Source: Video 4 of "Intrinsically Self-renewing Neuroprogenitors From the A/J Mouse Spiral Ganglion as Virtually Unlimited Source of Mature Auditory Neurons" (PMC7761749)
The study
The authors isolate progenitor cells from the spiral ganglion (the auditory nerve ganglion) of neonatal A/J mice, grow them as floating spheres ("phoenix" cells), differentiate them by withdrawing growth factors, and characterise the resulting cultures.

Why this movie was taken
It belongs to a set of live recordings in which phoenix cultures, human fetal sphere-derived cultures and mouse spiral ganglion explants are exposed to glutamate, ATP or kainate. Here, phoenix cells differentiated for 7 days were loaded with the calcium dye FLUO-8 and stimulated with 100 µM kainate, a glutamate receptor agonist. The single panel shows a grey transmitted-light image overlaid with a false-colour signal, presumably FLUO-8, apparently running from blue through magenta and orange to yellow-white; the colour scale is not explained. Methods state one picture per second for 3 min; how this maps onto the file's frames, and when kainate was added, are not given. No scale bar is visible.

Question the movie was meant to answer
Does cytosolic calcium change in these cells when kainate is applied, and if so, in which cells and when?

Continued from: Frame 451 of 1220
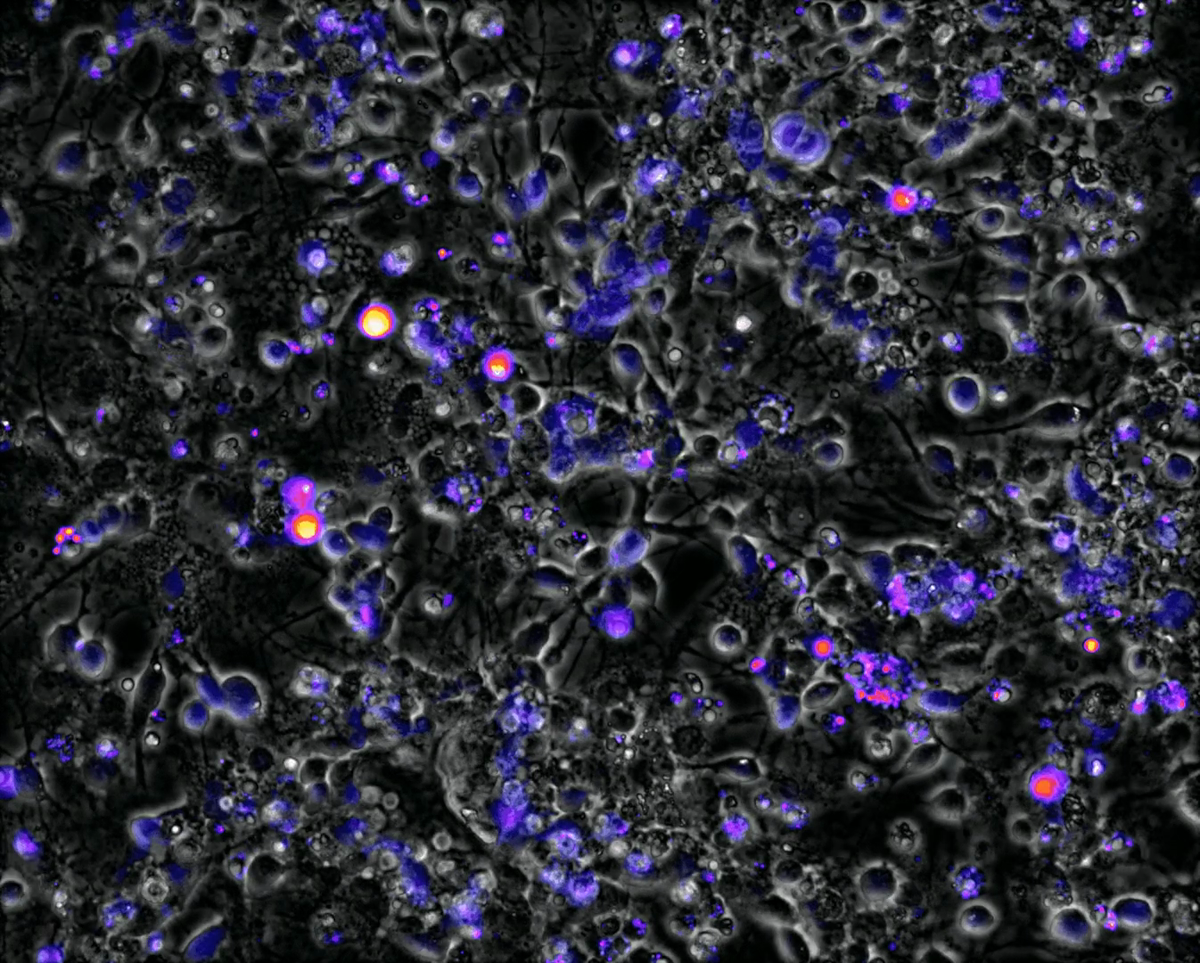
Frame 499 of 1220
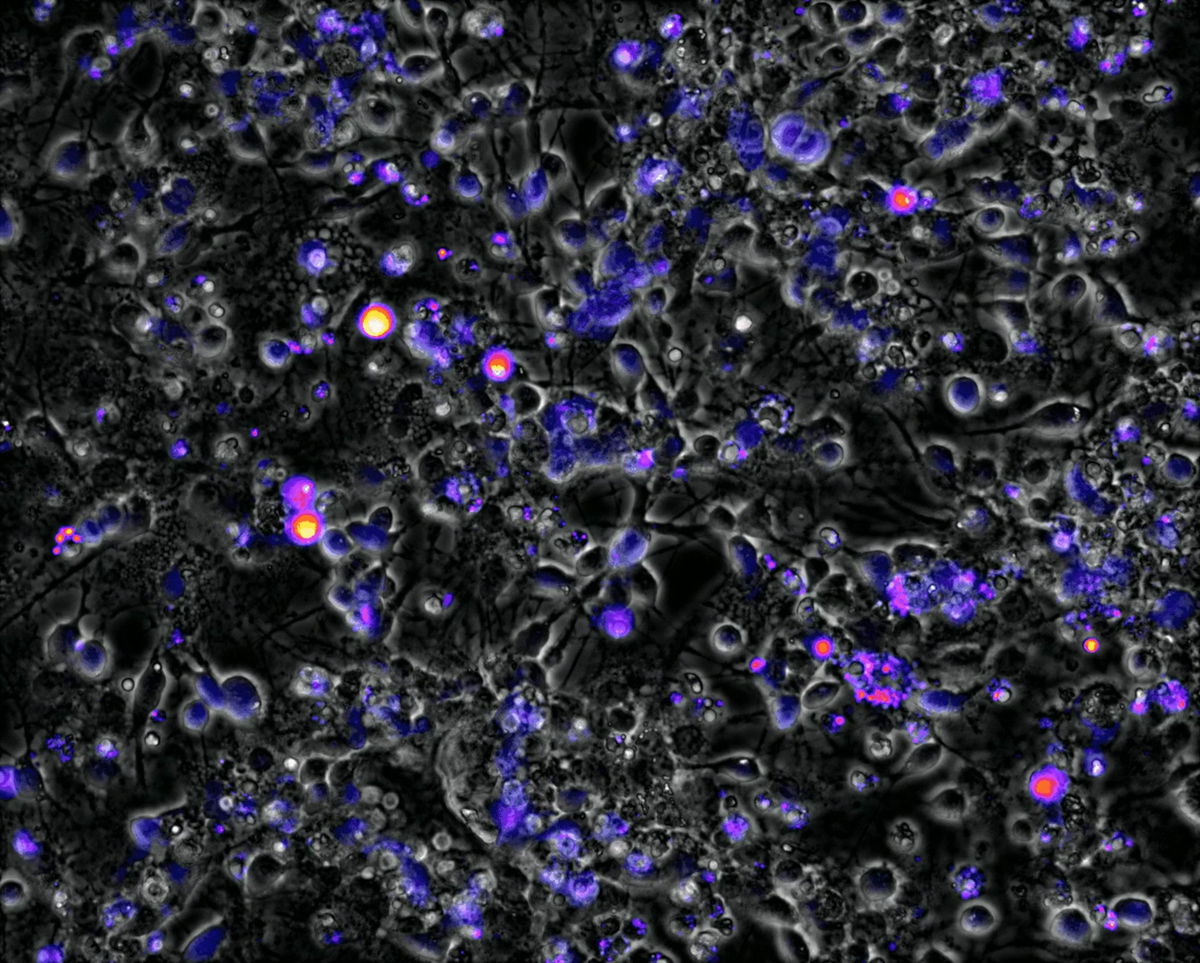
The culture's cells show no new behaviour, because the file again holds one image, now in focus. The oval somata and process-bearing cells remain at low FLUO-8 signal in it. The flat cells above the centre keep their extra granular signal, and an out-of-focus ring lies just above them, so it is probably the floating body's glow rather than calcium rising in those cells.

If the focus slip marked kainate addition, the presumed neurons have been seen only once since then. Because kainate leaves AMPA receptors only weakly desensitised, a response should be sustained and should still be visible once the drug has mixed. This single image is too little to tell slow delivery from missing receptors or calcium channels.

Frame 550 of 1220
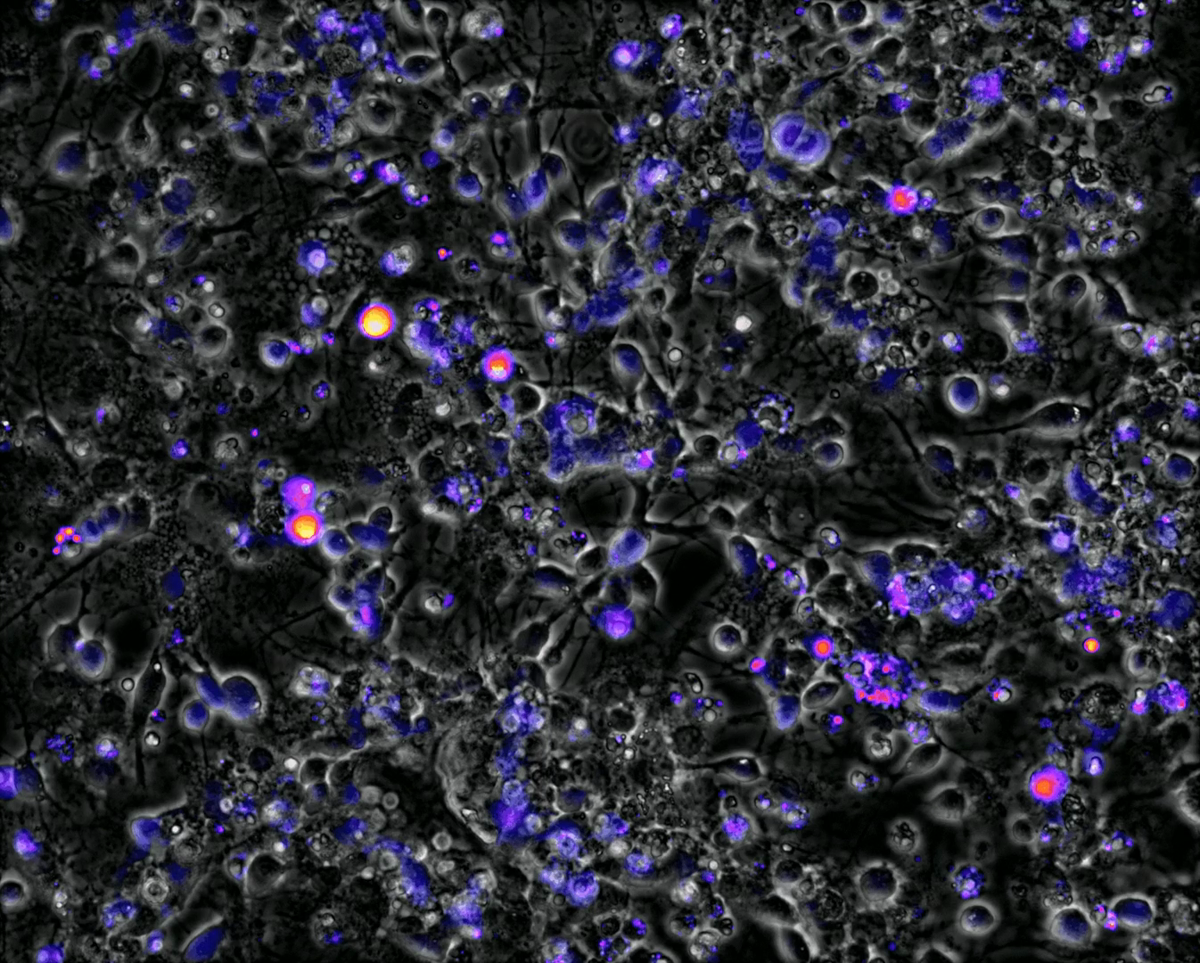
The attached cells hold resting calcium while the floating body's glow passes on across them. When the picture is renewed, the flat patch above the centre loses its extra FLUO-8 signal and the cells just beyond it, farther up, gain some; by the end these have dimmed again as well. The out-of-focus ring moves in the same direction, about two cell diameters between images. A calcium wave could also pass from one cell to the next, but the matching ring makes a dye-bearing body overhead the better explanation. The first patch's loss is therefore not evidence that a flat cell pumped out calcium.

The oval somata and process-bearing cells away from this path stay unchanged apart from the slow shared dimming. A second small floating body, in the upper right, also moves up and to the left without any lasting change in the cells it passes. There is still no sign that kainate has acted on the presumed neurons.

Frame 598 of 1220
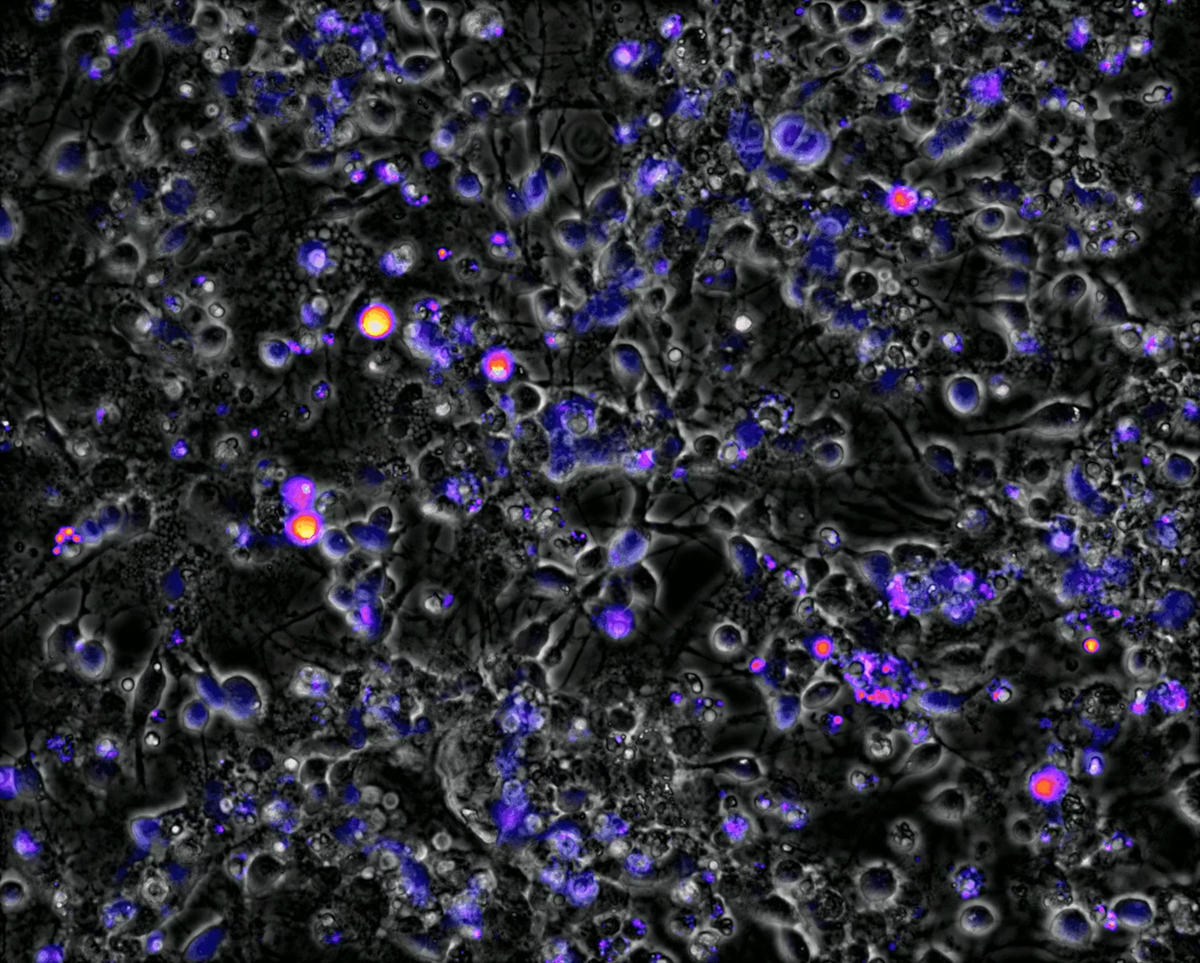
The culture's cells show nothing new, since one image is held through this interval. Oval somata, process-bearing cells and the ring-shaped vesicle-bearing cells carry the same low FLUO-8 signal, and none mounts a response. The most I can find is a few specks near the display threshold below a small bright particle just above the centre, too weak to call a calcium event and close to the floating body's path.

The out-of-focus ring lies among the process-bearing cells farther up. It stays put only because the image is repeated, so its stillness says nothing about whether it is drifting. If kainate was added at the focus slip, the presumed neurons have now stayed silent in three sharp images, which begins to count against a strong, immediate response but leaves slow delivery and missing receptors or channels open.

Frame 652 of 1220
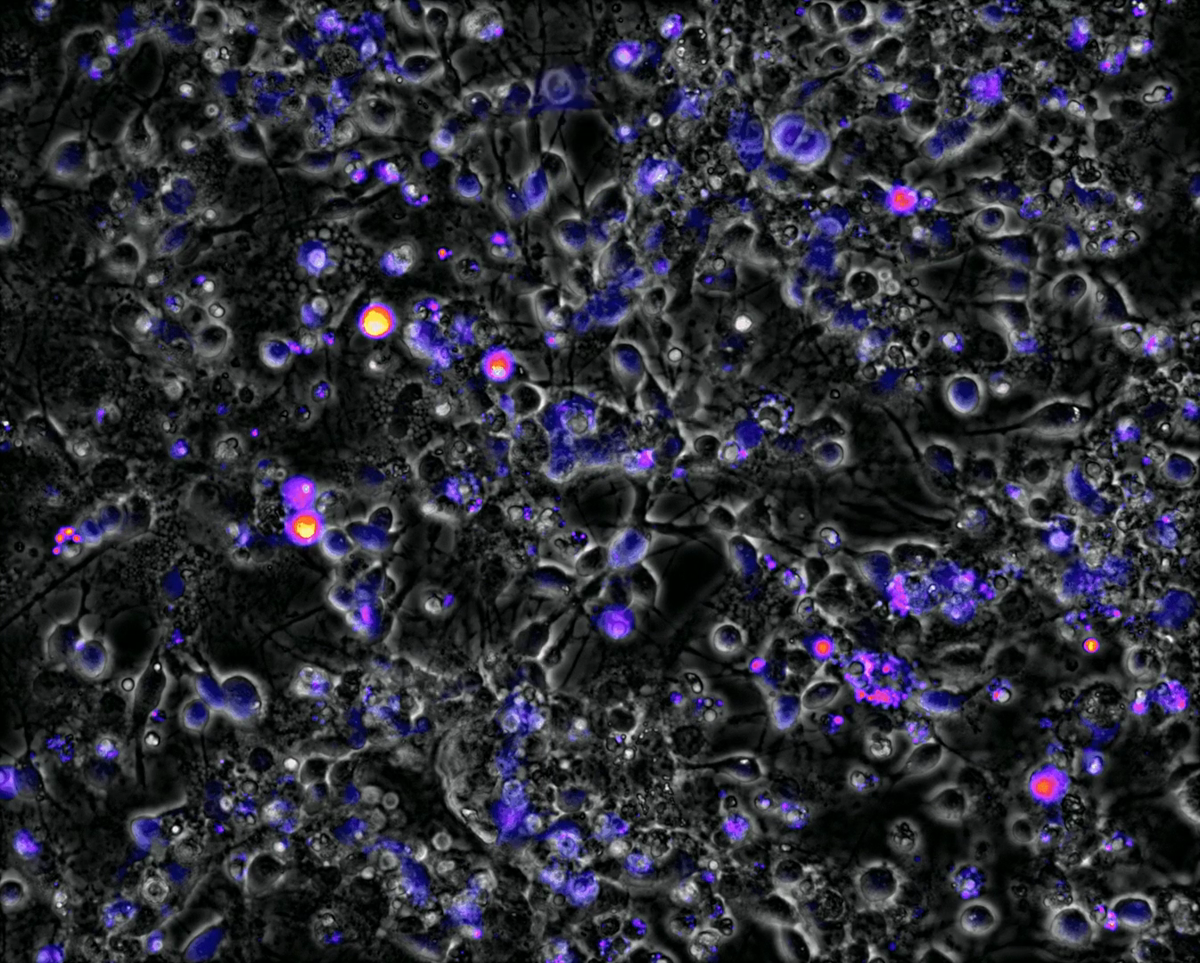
The culture's attached cells still hold resting calcium, and the new FLUO-8 signal probably comes from the floating body. A faint patch appears near the top, left of the midline, in the last moments, and it surrounds the out-of-focus ring, which has moved up from its earlier place among the process-bearing cells. A dye-bearing particle or detached dying cell drifting above the layer fits best, with its glow crossing the display threshold as it nears focus. Calcium rising in a flat cell below remains possible, but the match in position would then be a coincidence. A second weak patch near the compact bright body in the upper right likewise lies beside the smaller floating body.

The oval somata and process-bearing cells do not brighten with either patch, and the weak specks below the small bright particle fade again. The presumed neurons therefore give no sign of receptor-driven calcium entry. Late drug arrival and missing receptors or channels both remain open.

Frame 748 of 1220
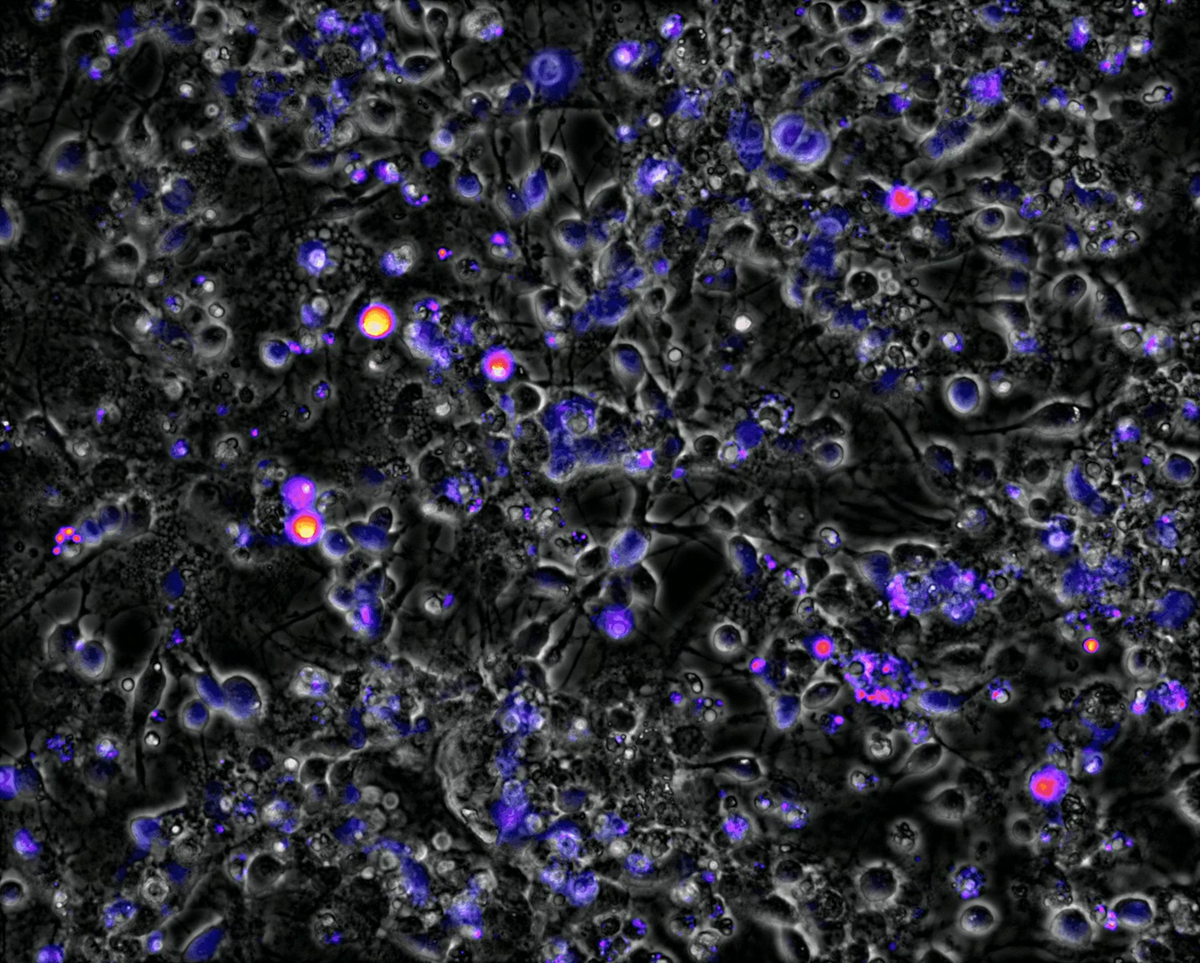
The culture's attached cells still hold resting calcium, and the faint FLUO-8 signal near the top clearly belongs to something floating above them. About midway through the interval, the patch tightens into a round halo centred on the out-of-focus ring as the ring shifts about half a cell diameter farther up and to the left. A signal that moves with a ring is not calcium rising in a fixed flat cell below. The body's steps are also much shorter than the two or three cell diameters it covered earlier. Together with its sharpening outline, this fits a detached, probably dying cell sinking into the slower fluid near the cell layer.

The oval somata, process-bearing cells and flat patches show no rise, only the slow loss of FLUO-8 signal that the compact bright bodies and granular clusters share. If kainate reached the dish at the focus slip, the presumed neurons probably lack enough receptors or calcium channels to raise somatic calcium visibly. Otherwise the drug may still be on its way.

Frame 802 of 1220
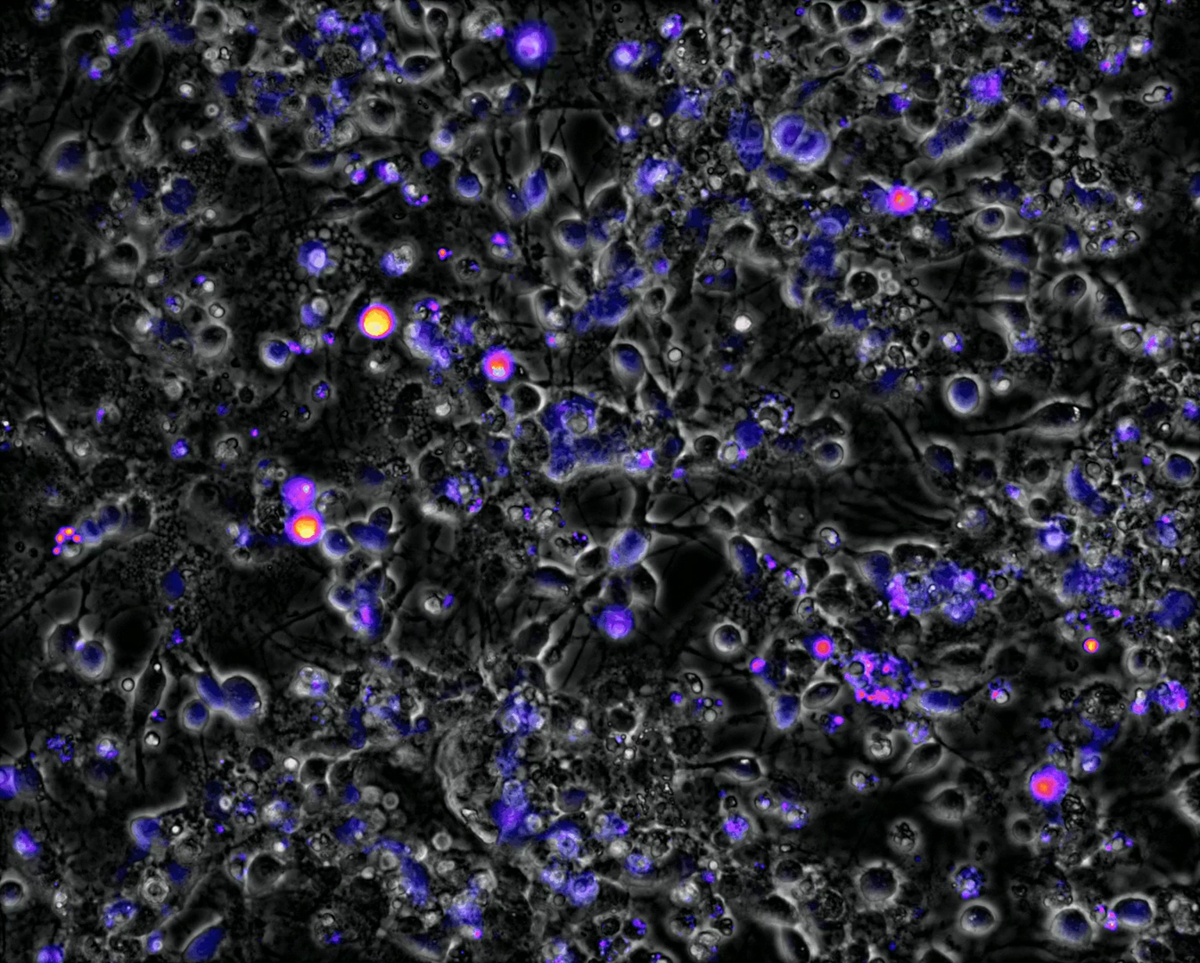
The culture's attached cells still hold resting calcium, and the only body to brighten clearly is the floating one near the top. It moves up and to the left by short steps, early and again at the end, and its FLUO-8 signal gathers into a brighter, compact core as its diffuse halo shrinks. A detached, dye-filled cell sinking toward the focal plane would concentrate its light in this way. A calcium rise inside it cannot be excluded, but would not by itself explain the tighter outline. Its compact glow now resembles the bright round bodies, so some of those may also be detached or dying cells.

The presumed neurons, including those radiating processes below the centre, and the flat cells show no rise. The body now covers only about half a cell diameter per image, far less than when it crossed the culture. Medium is therefore still moving across the field, but slowly where the body now lies. Late exposure and missing receptors or channels remain unresolved.

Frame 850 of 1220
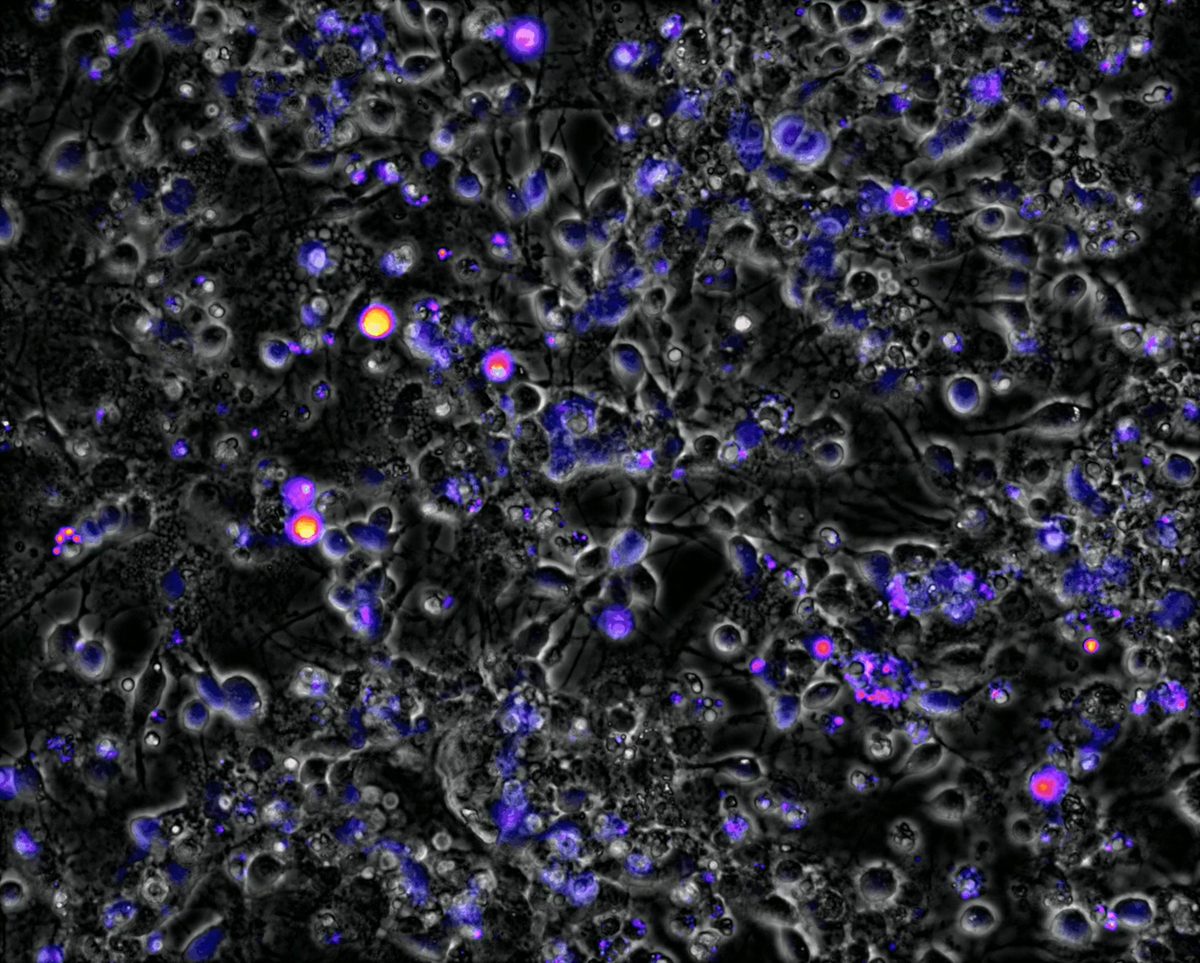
The culture's attached cells hold their resting calcium again. The oval somata, process-bearing cells and flat patches show no rise beyond their slow shared dimming, and the file adds only one held image before it is renewed at the end.

The floating body near the top shifts farther up and slightly left in the last moments as its core becomes a little brighter. Brightening together with movement still fits a detached, dye-filled cell settling toward focus better than calcium entry through receptors. The compact bright body in the upper right changes the pattern of its core, and a weakly labelled patch spreads along its far side. The smaller floating body, last seen close by and moving in this direction, is probably passing over it, so blebbing of a dying cell is not needed to explain the change.

Neither change is shared by the presumed neurons. Their continued silence makes recent effective exposure of a strongly responsive population unlikely, but does not distinguish undelivered kainate from missing receptors or calcium channels.

